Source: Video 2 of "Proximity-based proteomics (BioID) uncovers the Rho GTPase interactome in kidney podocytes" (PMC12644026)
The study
The authors map proteins near the Rho GTPases RhoA, Rac1 and Cdc42 in immortalized human podocytes (kidney filter cells), and test some of them by gene knockout. One is ARHGEF12, a guanine nucleotide exchange factor for RhoA.

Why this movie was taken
It is one of a pair (Videos S1 and S2) comparing control and ARHGEF12 knockout podocytes (pooled CRISPR lines). The file has no caption or label; from the order it is probably the knockout, but this is unsure. Cells on laminin-coated glass-bottom dishes were transfected with mCherry-paxillin (red), a marker of focal adhesions that can also be diffuse in the cytoplasm, and imaged 24 h later. Single panel, one channel. The methods give one image every 2 min for about 60 min; this file has 17 frames, so its exact interval and duration are unsure. No clock or scale bar is seen in the first and last frames.

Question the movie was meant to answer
How do the cell, its edge and its paxillin-marked adhesions behave over time?

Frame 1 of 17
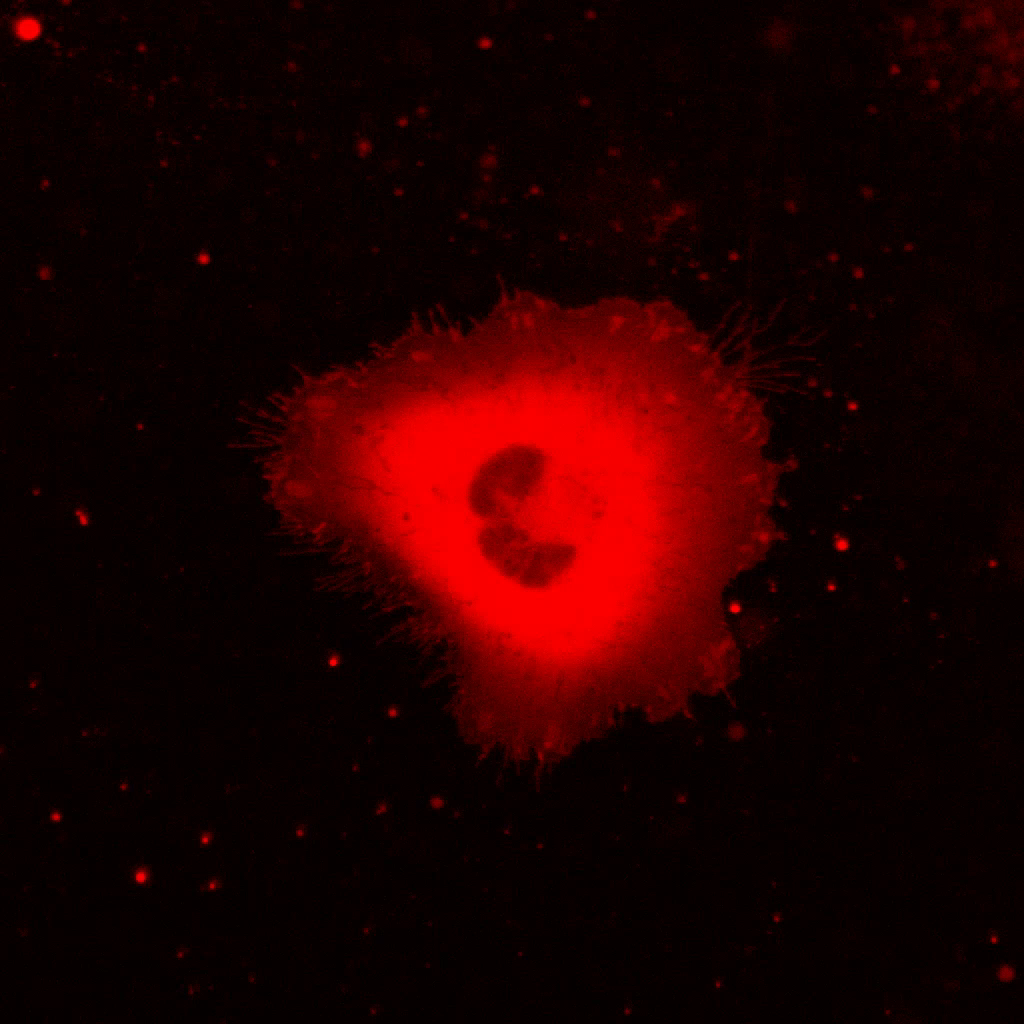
This is a single human podocyte spread on laminin, a few tens of hours after receiving mCherry-paxillin. Paxillin is a scaffold that joins integrin adhesions when they form and leaves when they disassemble, exchanging with a soluble cytoplasmic pool. In other spreading cells, Rac1 and Cdc42 drive actin protrusion and small new adhesions, while RhoA drives myosin contraction, which matures adhesions and pulls edges in. ARHGEF12 activates RhoA, so its loss could weaken this contractile arm; this cell is probably from the knockout pool, but one unlabelled cell cannot show that.

The cell is now broadly spread and has no single clear front. Most of its paxillin is soluble, saturating the thick cell body and sparing two curved nuclear profiles, either two nuclei or one deeply lobed one. Only in the thin peripheral lamella do adhesions stand out, as small patches near the margin; any beneath the cell body would be hidden by the glare. Thin fibres fringe several edges, most densely along the concave flank between two lobes, and fan out from one corner. They are probably retraction fibres left where the edge withdrew, though filopodia look similar in a still, and only later frames can show which edges are advancing or retreating.

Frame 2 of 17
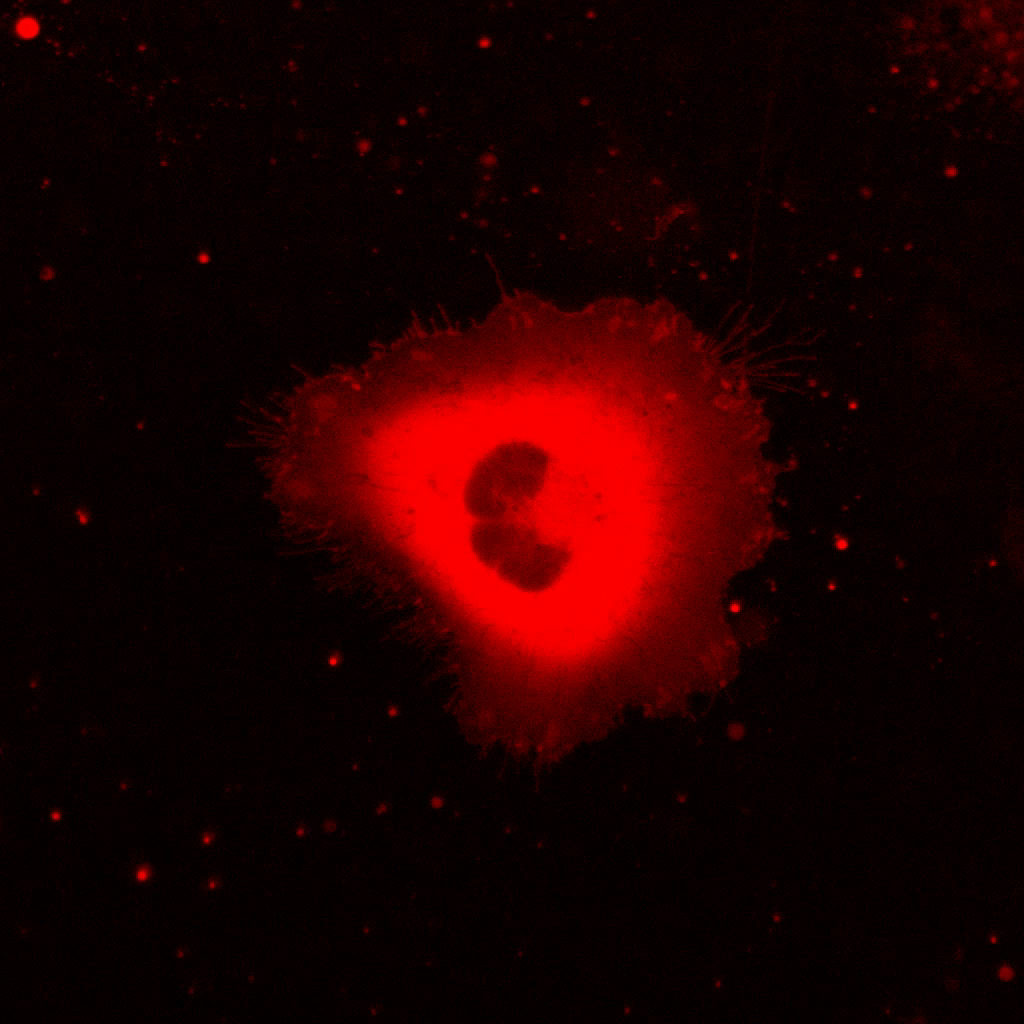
The podocyte holds its ground over this interval: its outline, lobes and concave flank nearly superimpose on the previous frame, so protrusion and contraction are close to balanced around most of the margin. The fibres fanning from the upper corner keep almost the same positions and lengths, which fits retraction fibres anchored to the laminin better than actively probing filopodia. One fibre on the upper margin behaves differently, reaching visibly farther out; it is probably a growing filopodium, although a fibre swinging into focus would look similar.

Remodelling is local. At the lower corner beside the right-hand flank, the thin edge now surrounds a small dark gap, probably uneven lamellar protrusion or local withdrawal. Small bright patches and ring-like spots inside the upper corner could be ruffles or vesicles as easily as adhesions. The nuclear profiles look fuller and crisper while many peripheral adhesions look fainter, so a slightly higher focal plane is likelier than widespread adhesion disassembly.

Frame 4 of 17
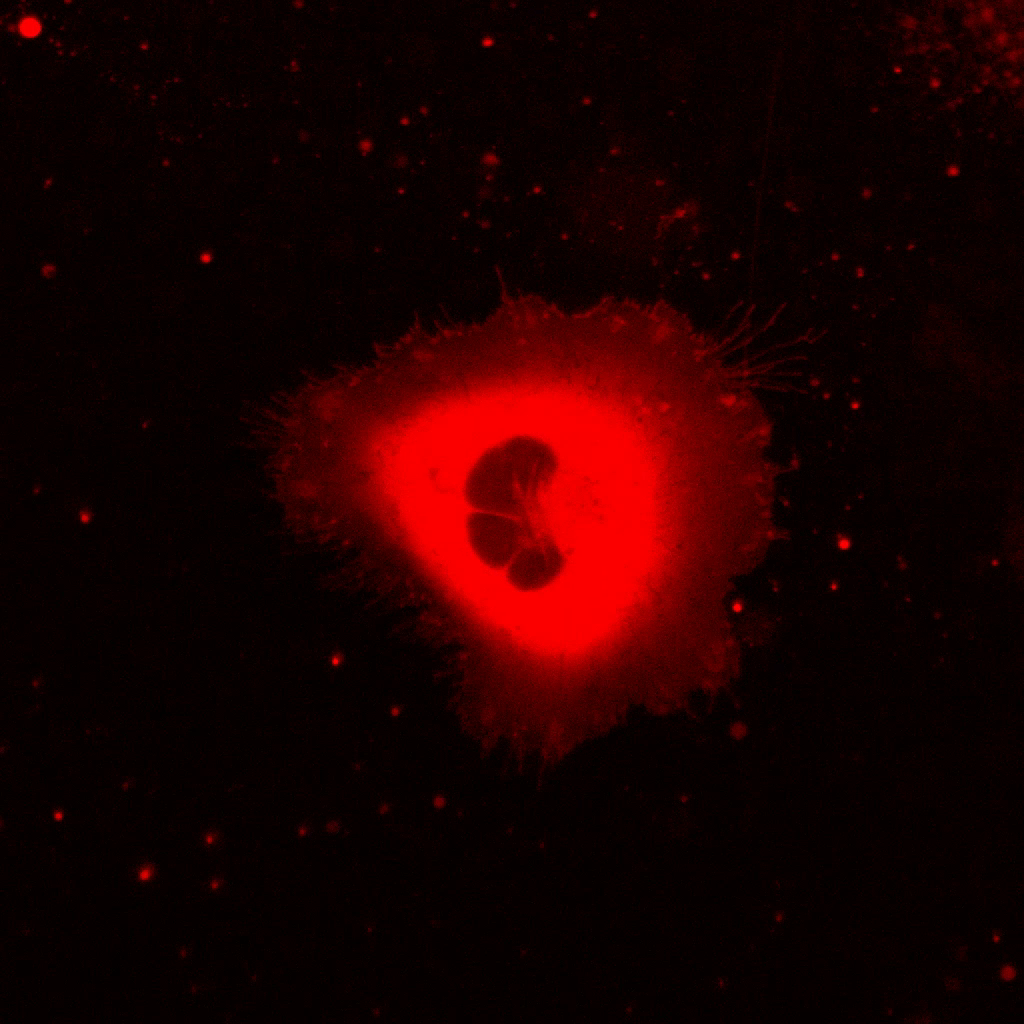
The podocyte stays anchored but draws in slightly at its left-hand lobe. That margin recedes by a small amount relative to the surrounding debris, and the saturated thick cytoplasm behind it pulls back too, while the fibres beyond stay in place. This is what weak local contraction would leave behind, although bleaching or focus could also shrink the saturated area. Elsewhere the outline moves less, though the concave flank also thins, and several adhesion-like patches along the upper margin persist, so paxillin remains assembled there.

Paxillin also reorganises just inside the upper corner: the ring-like spots first form a clear small ring, which then condenses into one bright cluster. A podosome ring or small ruffle collapsing, or several adhesions merging, could each do this; actin is not labelled, so the movie cannot tell them apart.

The long upper fibre has begun to shorten and has tilted, so its earlier extension was transient, as expected of a filopodium. The thin rim around the gap near the lower right corner has opened, probably by local withdrawal.

The nuclear profile now shows three lobes rather than two, separated by narrow paxillin-filled clefts, with fine streaks crossing its hollow side. The clefts may be envelope folds or gaps between nuclei, and the streaks cytoplasm squeezed around cytoskeletal bundles. They sharpen progressively, so either continued focal drift or real nuclear deformation could explain them.

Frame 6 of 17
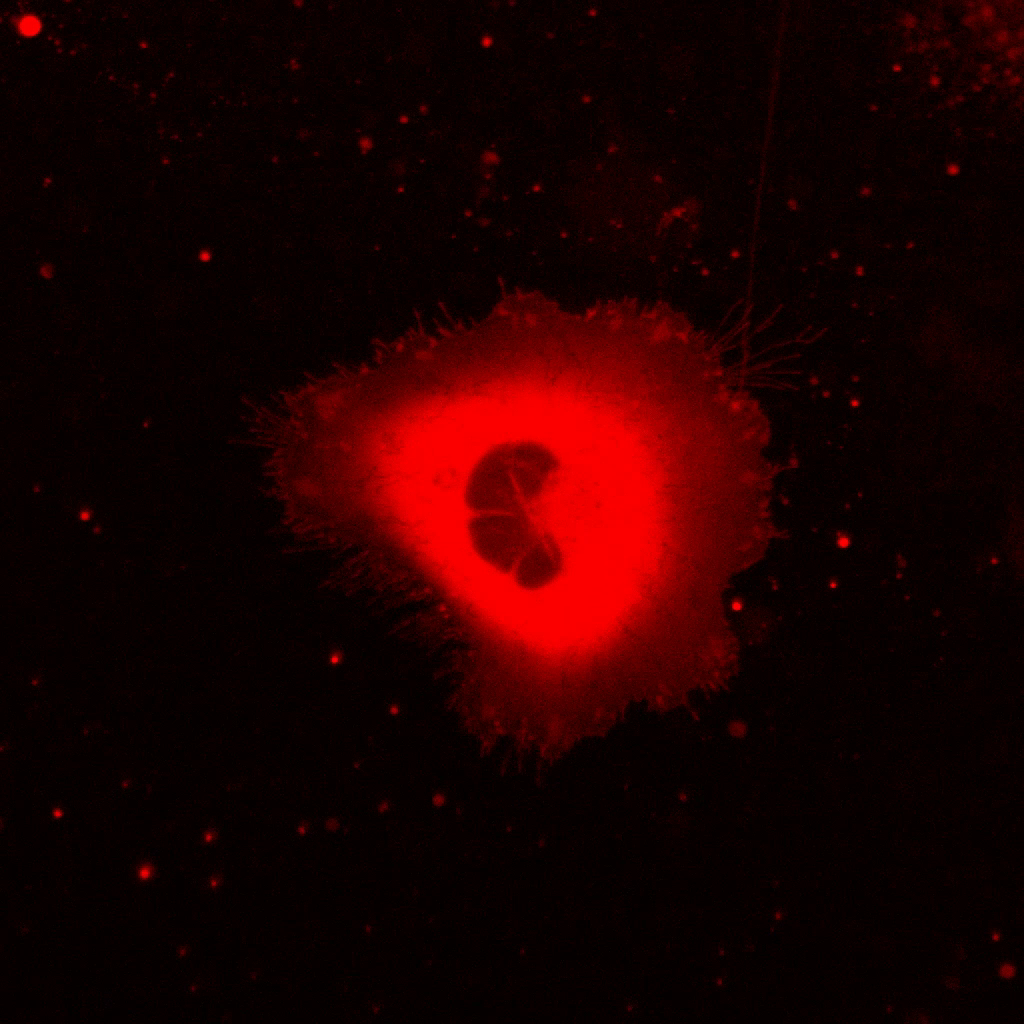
The podocyte keeps its footprint while its concave flank appears to loosen: darker gaps now separate the fibres there and reach closer to the thick cell body. The thin lamella is probably withdrawing between attached strands, which supports retraction fibres, though sharper focus near the substrate could also reveal them. The left lobe has stopped drawing in and the saturated cytoplasm has broadened slightly, so the earlier contraction was not sustained, and bleaching is a poor explanation for it. The upper filopodium goes on shortening to a stub.

Many paxillin patches persist along the upper margin. The bright cluster inside the upper corner splits and shifts toward the edge but stays bright, so paxillin is rearranging there more than leaving. A very long, straight fibre running away from this corner is now much clearer and reaches the edge of the field. It can be followed back through the fan to the margin, so it probably belongs to this cell.

Over the nucleus, several streaks give way to one straight diagonal band while the clefts between lobes remain. Cytoplasm in a groove along a cytoskeletal bundle could look like this, but so could a different optical plane.

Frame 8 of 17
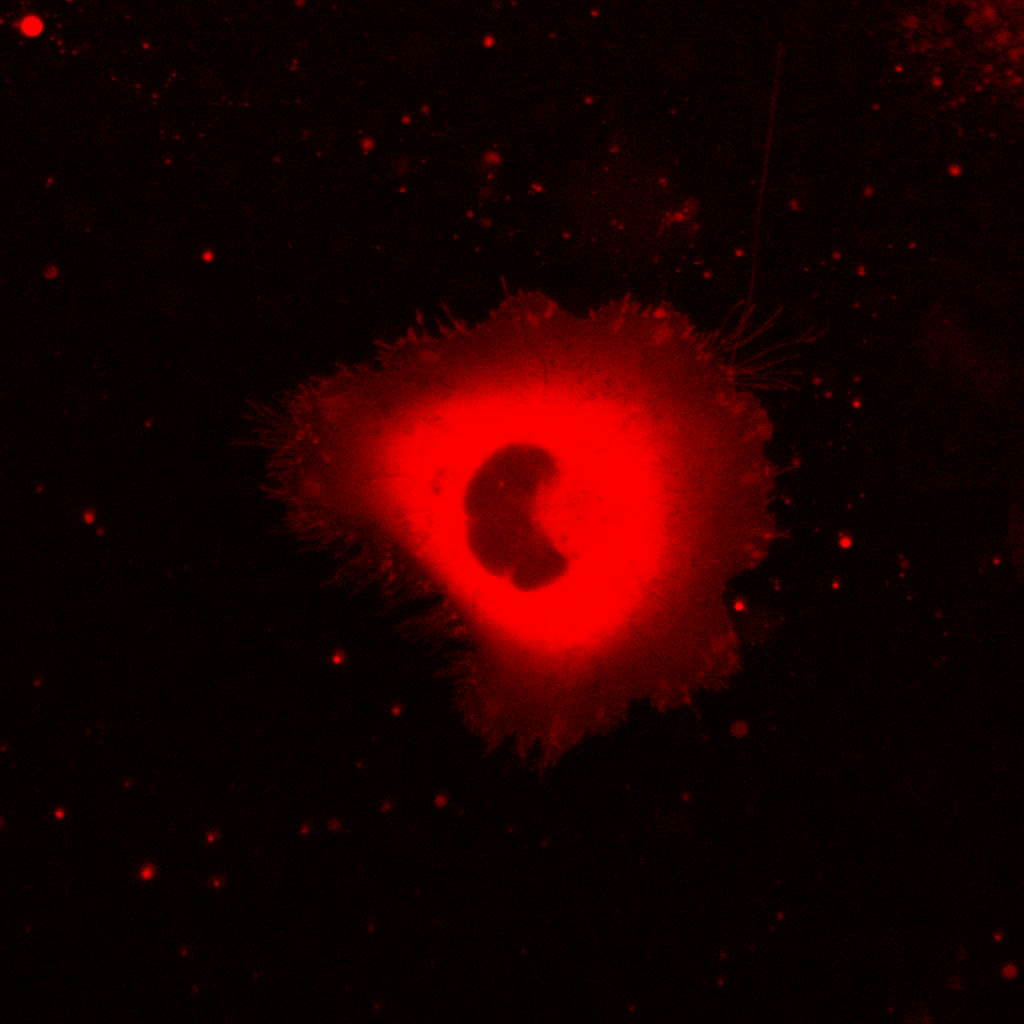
The podocyte's nucleus now reads as one deeply indented body. The paxillin-filled clefts and diagonal band fade in turn, leaving a continuous kidney-shaped profile with small notches where clefts met its rim. The clefts were therefore probably grooves or folds in the nuclear surface, and the optical section now passes through more of the nuclear interior. Real unfolding is possible, but fusion of separate nuclei is very unlikely. The earlier option of several nuclei now looks wrong. The hollow side holds mottled cytoplasm, a common site for centrosome and Golgi, though neither is labelled.

Most of the margin stays nearly balanced, but the concave flank keeps withdrawing. Its main gap deepens into a wedge that reaches close to the thick cell body, while the strands on either side hold on, and the visible lamella there shrinks by about a tenth. The lamella is probably retracting between points still held by integrins. Large paxillin patches persist along the upper margin, while the cluster inside the upper corner dims. The lower lobe's rim looks more jagged, probably from similar small withdrawals.

The long distant fibre loses its far end progressively, as a retracting or detaching strand would; the rest of it stays sharp, so a focal change is a less likely explanation.

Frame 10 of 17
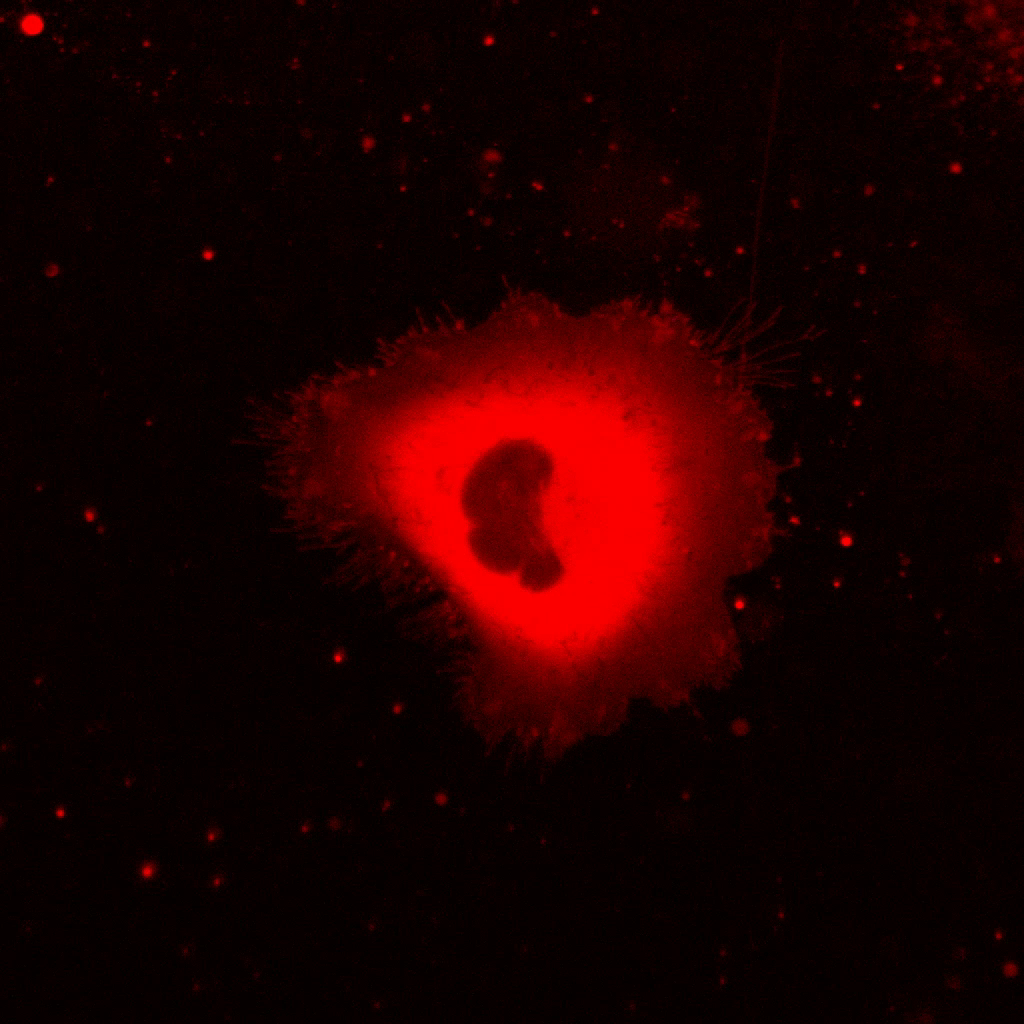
The podocyte keeps its spread footprint, so protrusion and contraction still nearly cancel around the margin, while its nuclear outline becomes more lobed again. The notches on its outer and lower rims deepen in turn, and faint streaks of paxillin-containing cytoplasm appear along the hollow side, which itself looks shallower. The nucleus stays continuous, supporting a single folded nucleus. Cytoskeletal bundles pressing on it could deepen these folds, but a different optical section is at least as likely.

More small dark spots appear around the thick cell body, probably vesicles or other organelles that exclude soluble paxillin. Several paxillin patches along the upper and right margins soften together; this favours a slightly higher focal plane over coordinated adhesion disassembly, since the edges they anchor do not retract.

The corner fibres remain in place, as attached retraction fibres would. The long distant fibre fades but keeps its new, shorter length with an abrupt end, so its withdrawal has stopped, probably because it is still attached there.

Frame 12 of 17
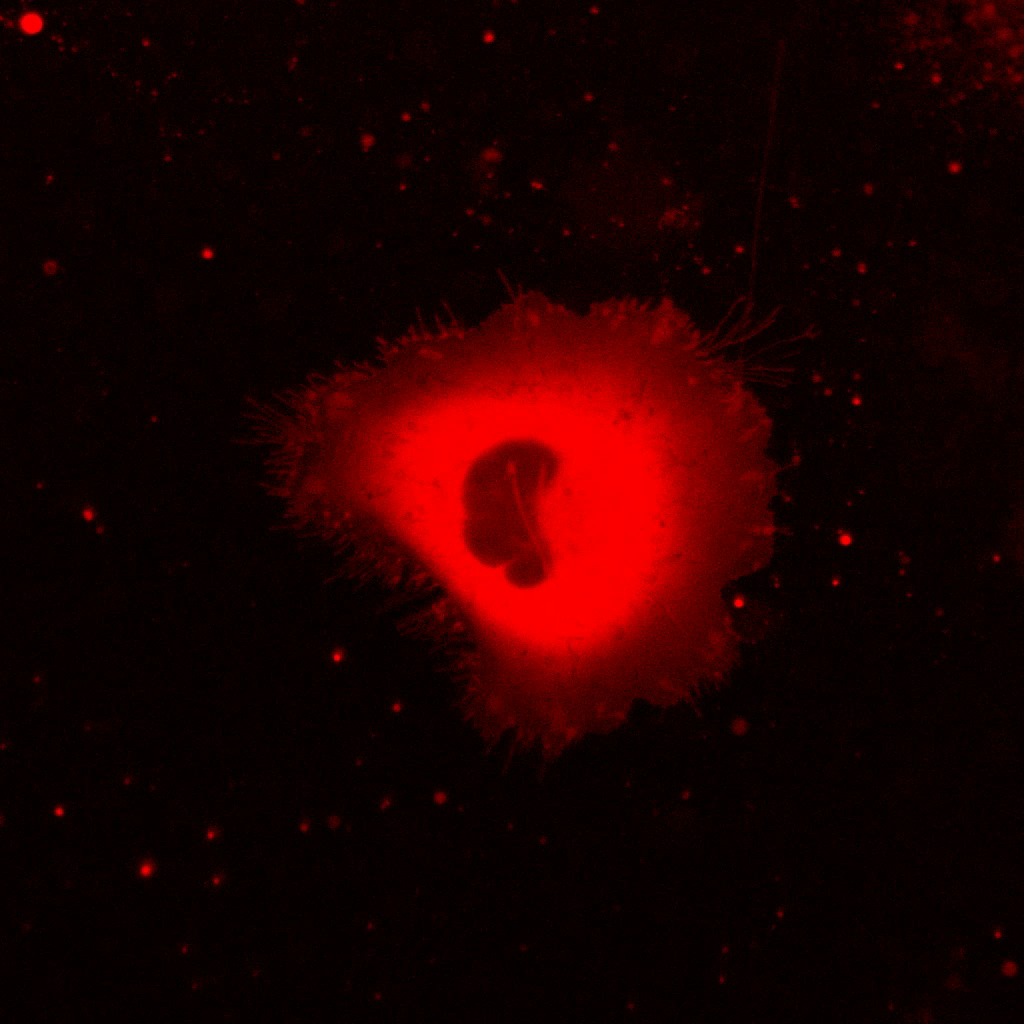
The podocyte's nucleus is again crossed by a narrow groove, filled with paxillin-containing cytoplasm. It first runs diagonally into the small lower lobe, then lies more steeply with a bulb-like upper end, while that lobe shifts toward the outer side of the nucleus. Focus alone would not easily shift the lobe and tilt the line together, so the nucleus is probably deforming or turning slightly, perhaps against a cytoskeletal bundle. A sloping fold sectioned at a new depth remains possible.

Peripheral paxillin patches and edge fibres sharpen as the groove returns, suggesting a focal plane nearer the laminin and a fold on the underside of the nucleus. Some larger patches reappear where they were, which supports focal change for those, but many small ones have a new layout, so adhesions are probably also turning over.

Most of the margin neither advances nor retreats clearly, and the corner fibres stay attached. Along the upper margin the filopodium that had shrunk to a stub extends again, by less than before, so the same spot on the edge is probing repeatedly. On the concave flank a second gap opens beside the deep wedge, leaving narrow attached strands.

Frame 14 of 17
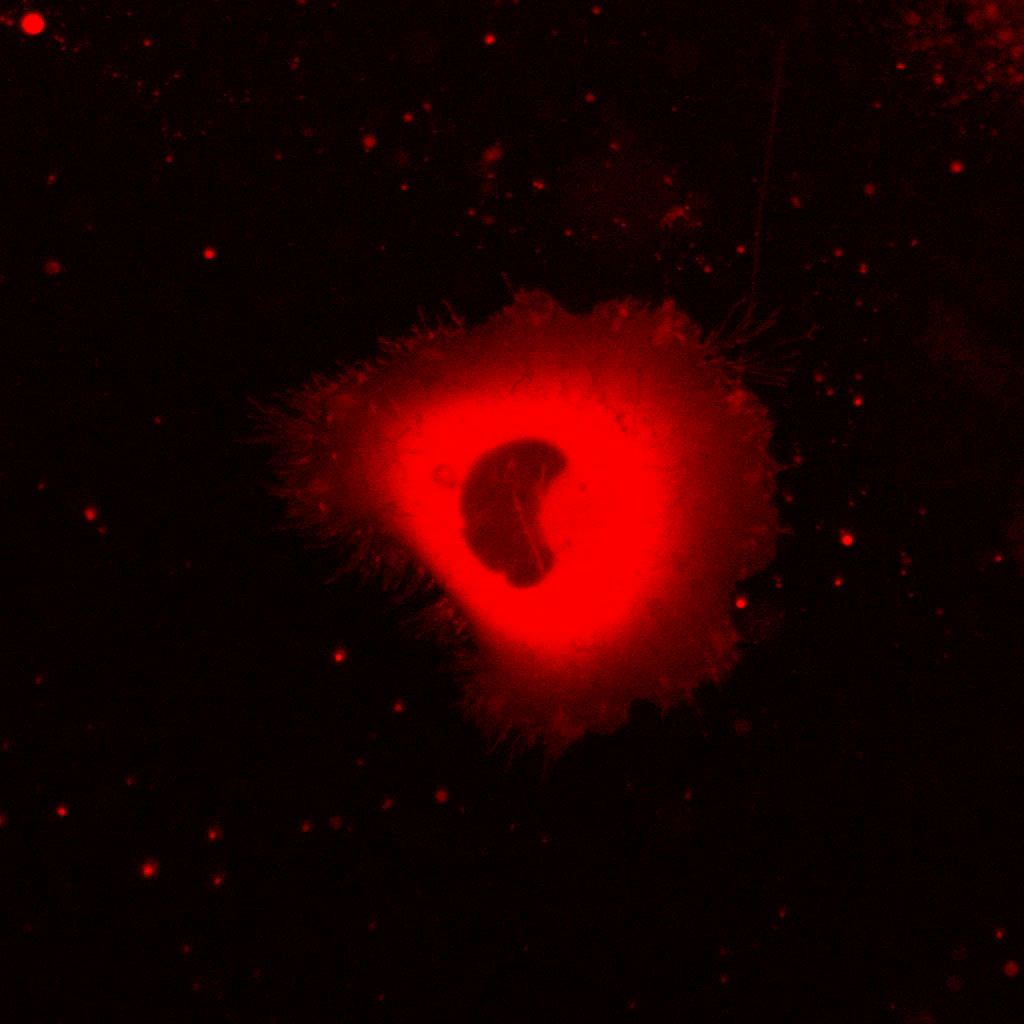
The podocyte's nucleus keeps reshaping while the cell stays anchored. The cleft that set off the small lower lobe first breaks into curled, paxillin-containing streaks, then largely disappears, leaving a notch in a smoother crescent. The longer diagonal groove persists and the hollow side looks deeper, so the cleft and groove are probably separate folds. Forces from the surrounding cytoskeleton could be deforming the envelope, although a different section through curled folds would look similar.

The groove remains visible as many edge fibres soften, which weakens the earlier inference that it lies on the nuclear underside.

Fine dark threads now stand out in the thick cytoplasm between the nucleus and the upper margin, probably mitochondria excluding soluble paxillin. A small dark body beside the outer face of the nucleus opens into a ring. It has been there from the start, as a short thread, a hook, an earlier small ring and a comma, so it is more likely a curling organelle such as a mitochondrion than a new vacuole.

Large paxillin patches persist along the upper margin without clear net advance or retreat. The concave flank, by contrast, splits into more separate strands that point more steeply away from the body, and its lamella shrinks again, so slow withdrawal there continues beside a stable edge.

